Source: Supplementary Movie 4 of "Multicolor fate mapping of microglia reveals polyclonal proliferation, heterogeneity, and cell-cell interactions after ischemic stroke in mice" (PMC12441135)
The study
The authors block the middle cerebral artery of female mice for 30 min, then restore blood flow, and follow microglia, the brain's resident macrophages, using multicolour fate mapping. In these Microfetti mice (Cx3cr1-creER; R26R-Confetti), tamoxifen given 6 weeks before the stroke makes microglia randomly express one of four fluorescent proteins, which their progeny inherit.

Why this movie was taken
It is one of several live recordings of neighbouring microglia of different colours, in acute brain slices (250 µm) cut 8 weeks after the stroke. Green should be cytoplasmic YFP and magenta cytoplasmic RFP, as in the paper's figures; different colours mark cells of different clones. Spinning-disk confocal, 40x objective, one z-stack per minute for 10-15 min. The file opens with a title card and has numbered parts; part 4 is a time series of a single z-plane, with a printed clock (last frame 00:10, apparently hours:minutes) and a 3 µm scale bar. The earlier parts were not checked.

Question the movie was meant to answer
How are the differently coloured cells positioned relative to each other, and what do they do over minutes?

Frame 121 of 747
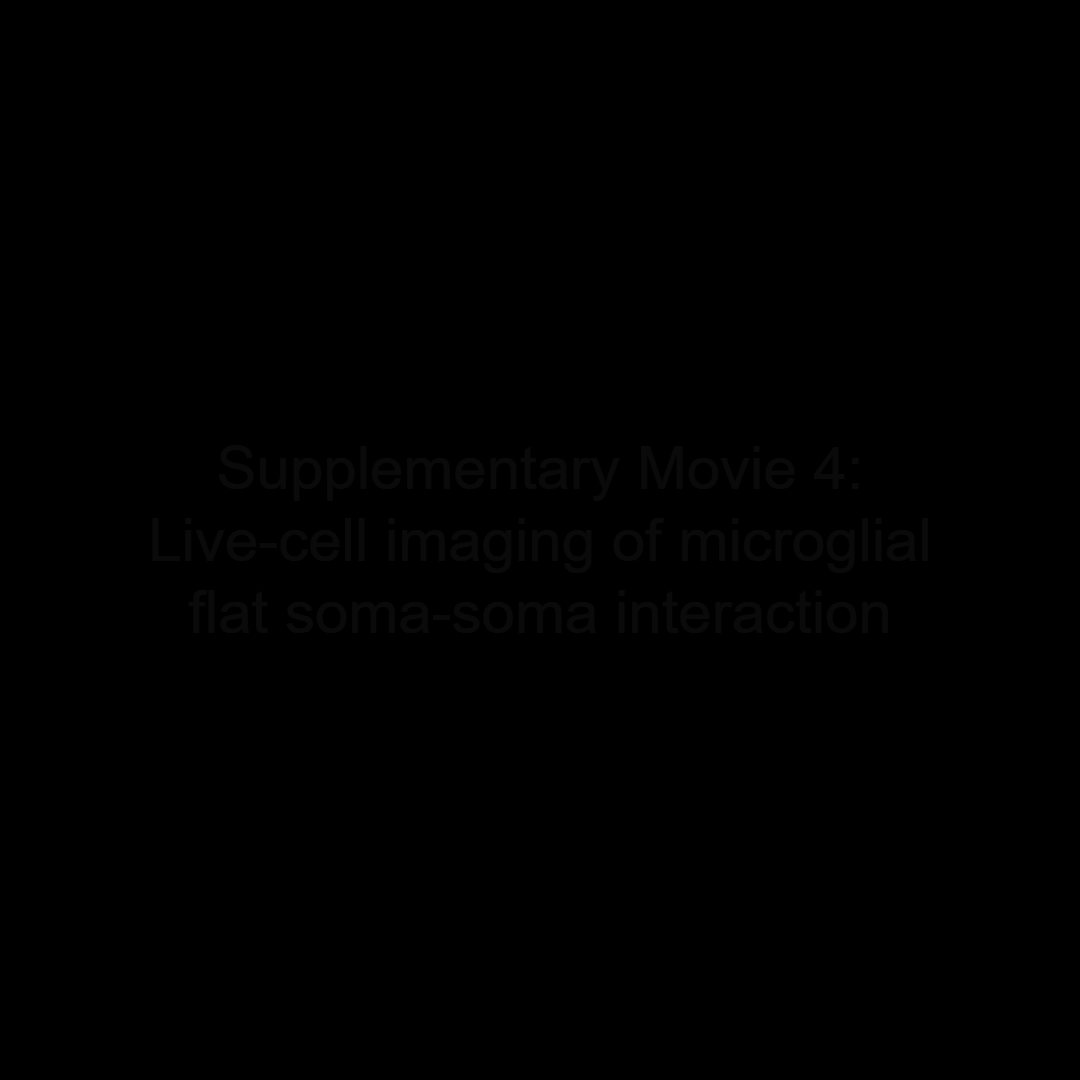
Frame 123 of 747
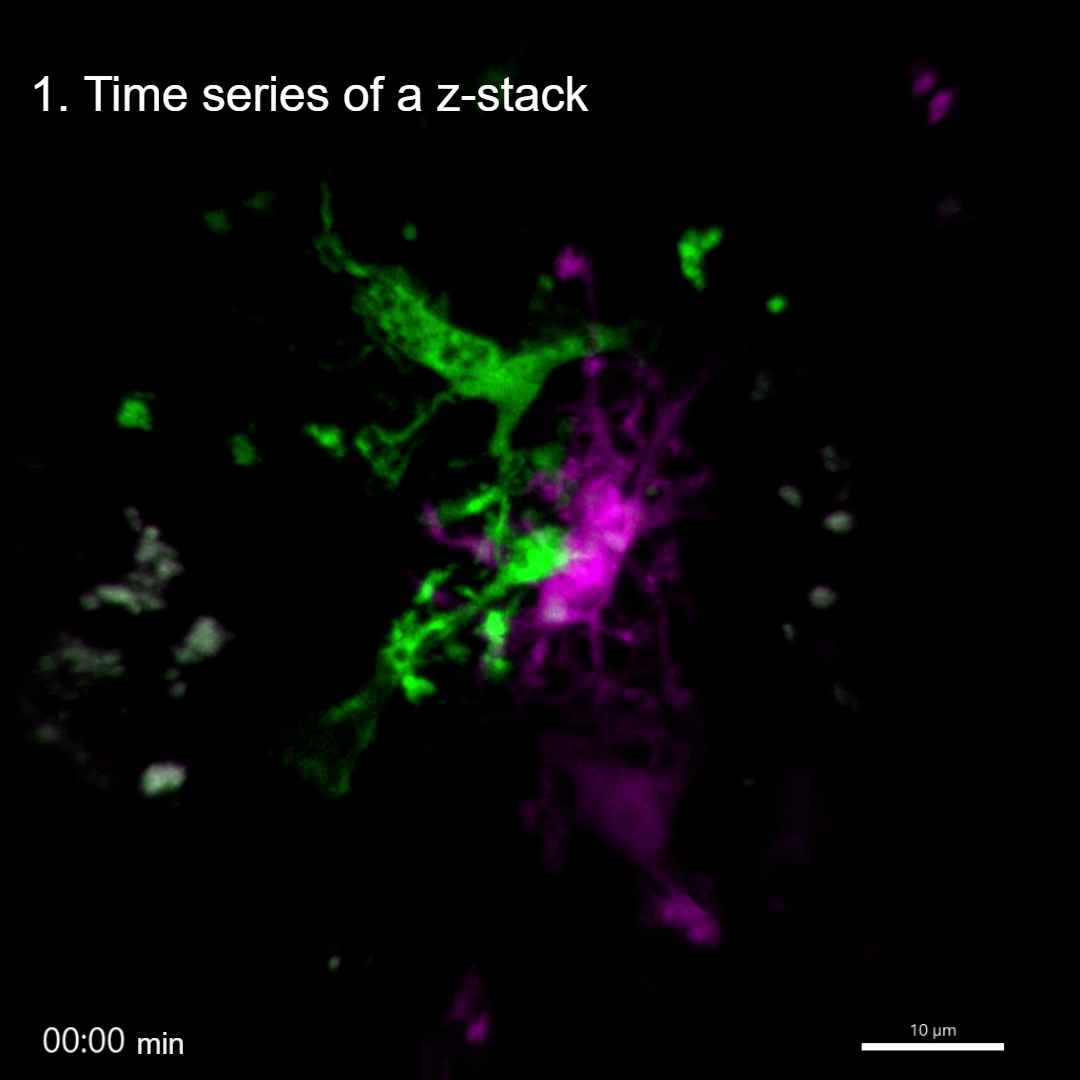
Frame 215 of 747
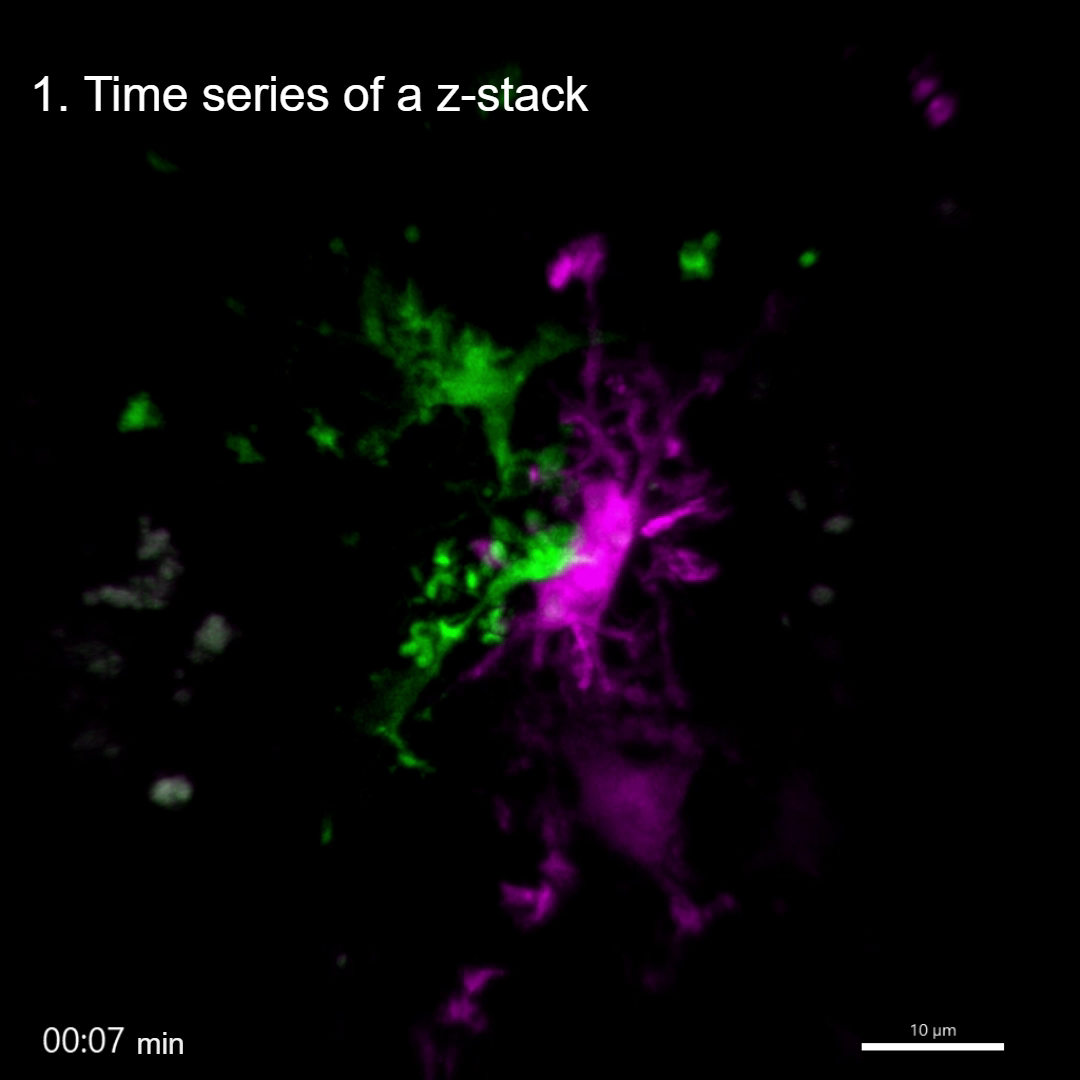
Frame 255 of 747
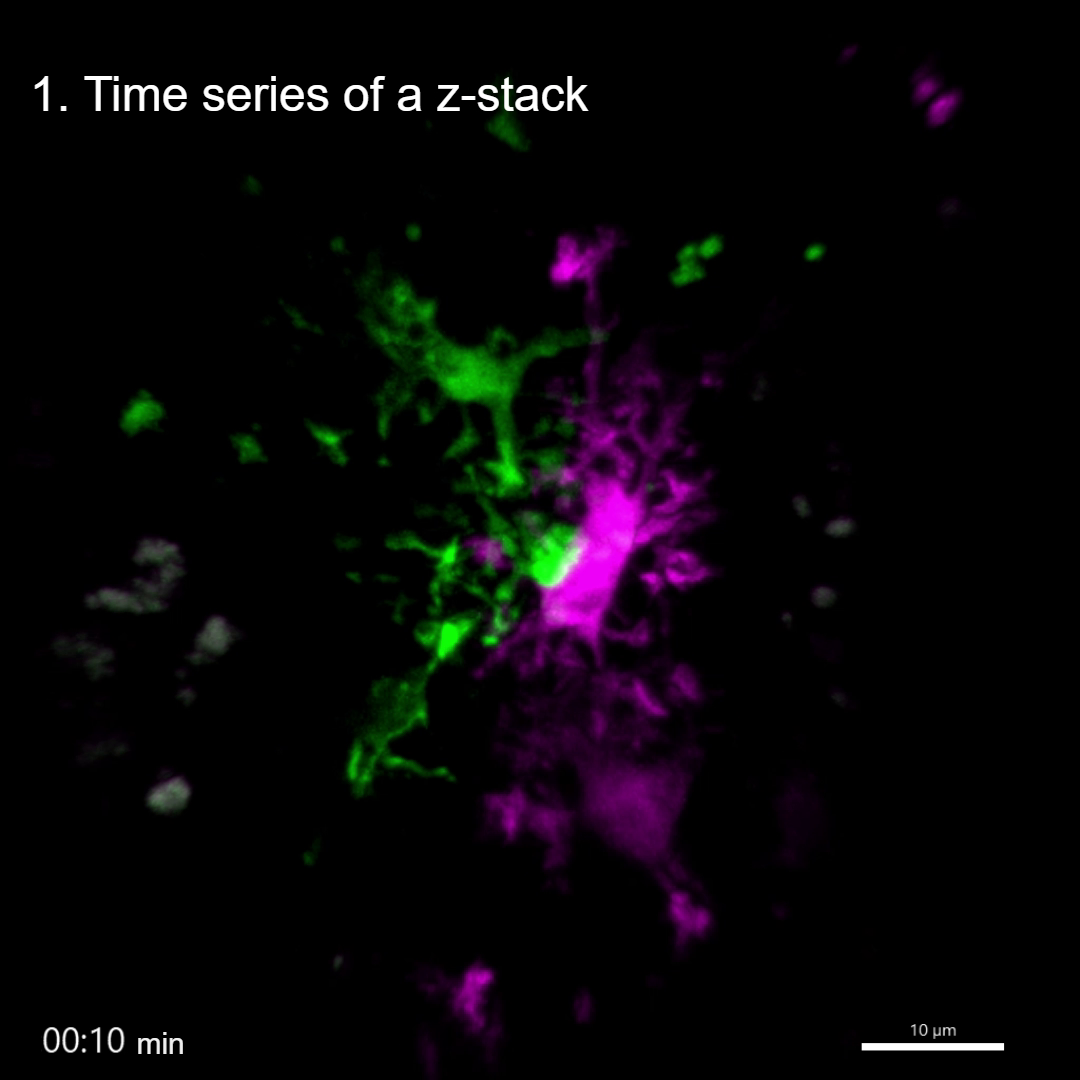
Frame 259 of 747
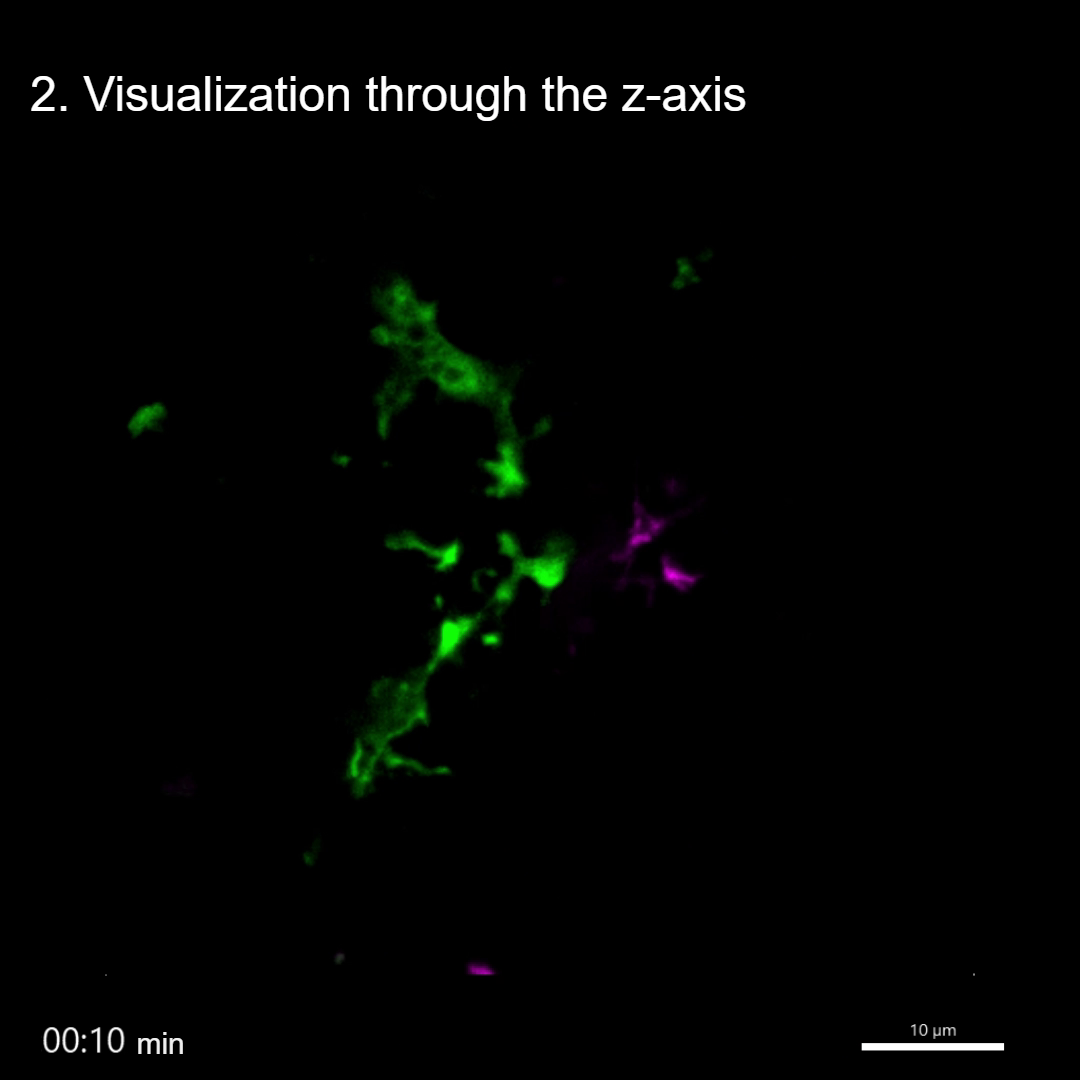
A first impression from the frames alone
A YFP finger repeatedly extends over the neighbouring clone's soma and withdraws while the bodies stay together. Seen: a thin YFP finger 2-3 µm long overlies the RFP soma at about 4 min, is absent at 5, returns at 7, is longest at 8, is a stub at 9 and has gone at 10, each time from nearly the same stretch of border. The single plane misses it. Known: microglia make actin filopodia on this time scale. Inference: a fixed contact site may be probed repeatedly, by a soma or lobe rather than by the branched arbor. A process crossing above the RFP soma, or focus drift, is the main alternative.

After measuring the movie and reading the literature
A brief finger crosses a neighbouring microglial cell
In one pair of microglia in a mouse brain slice after stroke, a thin finger 1-3 µm long at the edge of one cell lies across the other cell's body in projection, disappears and returns within minutes, while the two bodies stay side by side.

What cannot be tested comes first. The file gives z-slices only for 10 min, when the finger has gone, so its root, depth and contact with the RFP membrane are unknown; and the free edge of the body is hidden by its own arbor, so it cannot be compared with the contacted edge. Everything below concerns one pair of cells.

Two microglia of different clones lie side by side in a slice cut 8 weeks after stroke. The authors show them as a flat soma-soma contact, in one optical plane. In the whole-stack series a thin YFP ridge, 0.6-0.7 µm wide and up to about 3 µm long, leaves the right edge of the YFP body over the RFP soma. It is present in 5 of 11 stacks: 0, 4, 7, 8 and 9 min. The first reader missed 0 min. A dim granule lies nearly at the same place; comparing whole stack with single plane separates them, because the two agree at 1, 2, 3, 5, 6 and 10 min and differ by 2-12 times at the other five. An outline test finds spikes at the same five minutes, all from one spot and over bright RFP, and none along the rest of the lower right edge. At 6 min there is a bulge below threshold, so the second long run may start then.

Focus drift is not the cause for 4 and 7-9 min: depth is constant to about 0.3 µm from 1 to 10 min, and the method detects quarter-slice shifts. The 0-min stack matches poorly and is uncontrolled. Dimming is not the cause either, as the finger is also absent in bright images.

The simplest reading is a short protrusion of the YFP cell that extends and withdraws in minutes, like the rest of its arbor. A process crossing at another depth, or a finger tilting out of the volume, whose first slice already cuts the body, remains possible. A fixed exit point fits a preferred contact site, but it fits a single branch equally well, the scanned edge is no free-edge control, and dim spurs leave the lower edge at 8-10 min. Probing as a function is untested.

None of three other movies shows a second case by eye. The paper reports the same kind of act elsewhere: a process touches a soma and retracts (Fig. 6c). Microglial extension to and retraction from neighbours is also known in vivo. The passages read do not mention this finger; Supplementary Fig. 9 was not available. I take it as a small new instance of known behaviour and a caution that 'flat' in one plane need not be flat in depth.

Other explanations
(1) A branch of another YFP process crossing the body and the RFP soma at a different depth: about 15%. For: out of the single plane; the saturated body would hide it; a fixed exit point fits a fixed branch. Against: the ridge joins the body edge each time and nothing YFP continues beyond the RFP soma.
(2) Motion in and out of the imaged volume rather than growth: about 10%. For: the first z-slice already cuts the YFP body. Against: tissue drift is too small and has no jump at the right minutes; length is graded at 7-9 min.
(3) Granule: rejected for 0, 4, 7, 8, 9 min (whole-stack excess); it does explain the marks at 5 and 10 min and most of the one at 6.
(4) Bleed-through, display scaling, compression, bleaching: under 2%; the RFP soma is as bright when the finger is absent, scaling agrees between parts in 6 of 11 stacks, and the finger is absent in bright images at 1-3 and 10 min.
(5) Repeated probing of a contact site as a specific behaviour: not excluded, not shown.

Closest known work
Nearest: PMC12441135 (source; opened), extension of a process onto a differently coloured microglial soma and its withdrawal. Same: microglia to microglia, different clones, minutes, same slices. Differs: arbor process, between separated somata. Left as new: only that such a structure recurs at one spot of a pair already side by side, in a plane the authors do not show.
PMC8527836 (opened): Cx3cr1-GFP microglia in vivo extend processes to neighbours, connect, then retract after passing alpha-synuclein; larger scale, with cargo, no pre-existing soma contact.
PMC12782555 (opened): reactive microglia make reversible body-to-body contacts with neurons over minutes to hours; different partner, no thin fingers in the passages read.
PMC13365027 (opened): mobility of ageing microglia; no body-edge fingers between microglia in the passages read.
Recalled, not found by search, not opened: Bernier and colleagues 2019, cAMP-regulated microglial filopodia; a lead only.

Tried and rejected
Focus drift (plane matching with synthetic-shift control; a first scale fit in a check sat at the edge of its range and was redone; a check failed on a coding error). Dimming (static-granule normalisation). Granule taken for the finger (stack against plane). Spliced or repeated frames (11 distinct stacks). Ridge detection alone gives false positives at 5, 6 and 10 min. A comparison of contacted and free edges was tried but covers only edge next to the RFP soma plus a little above it; the free edge is hidden by the arbor.

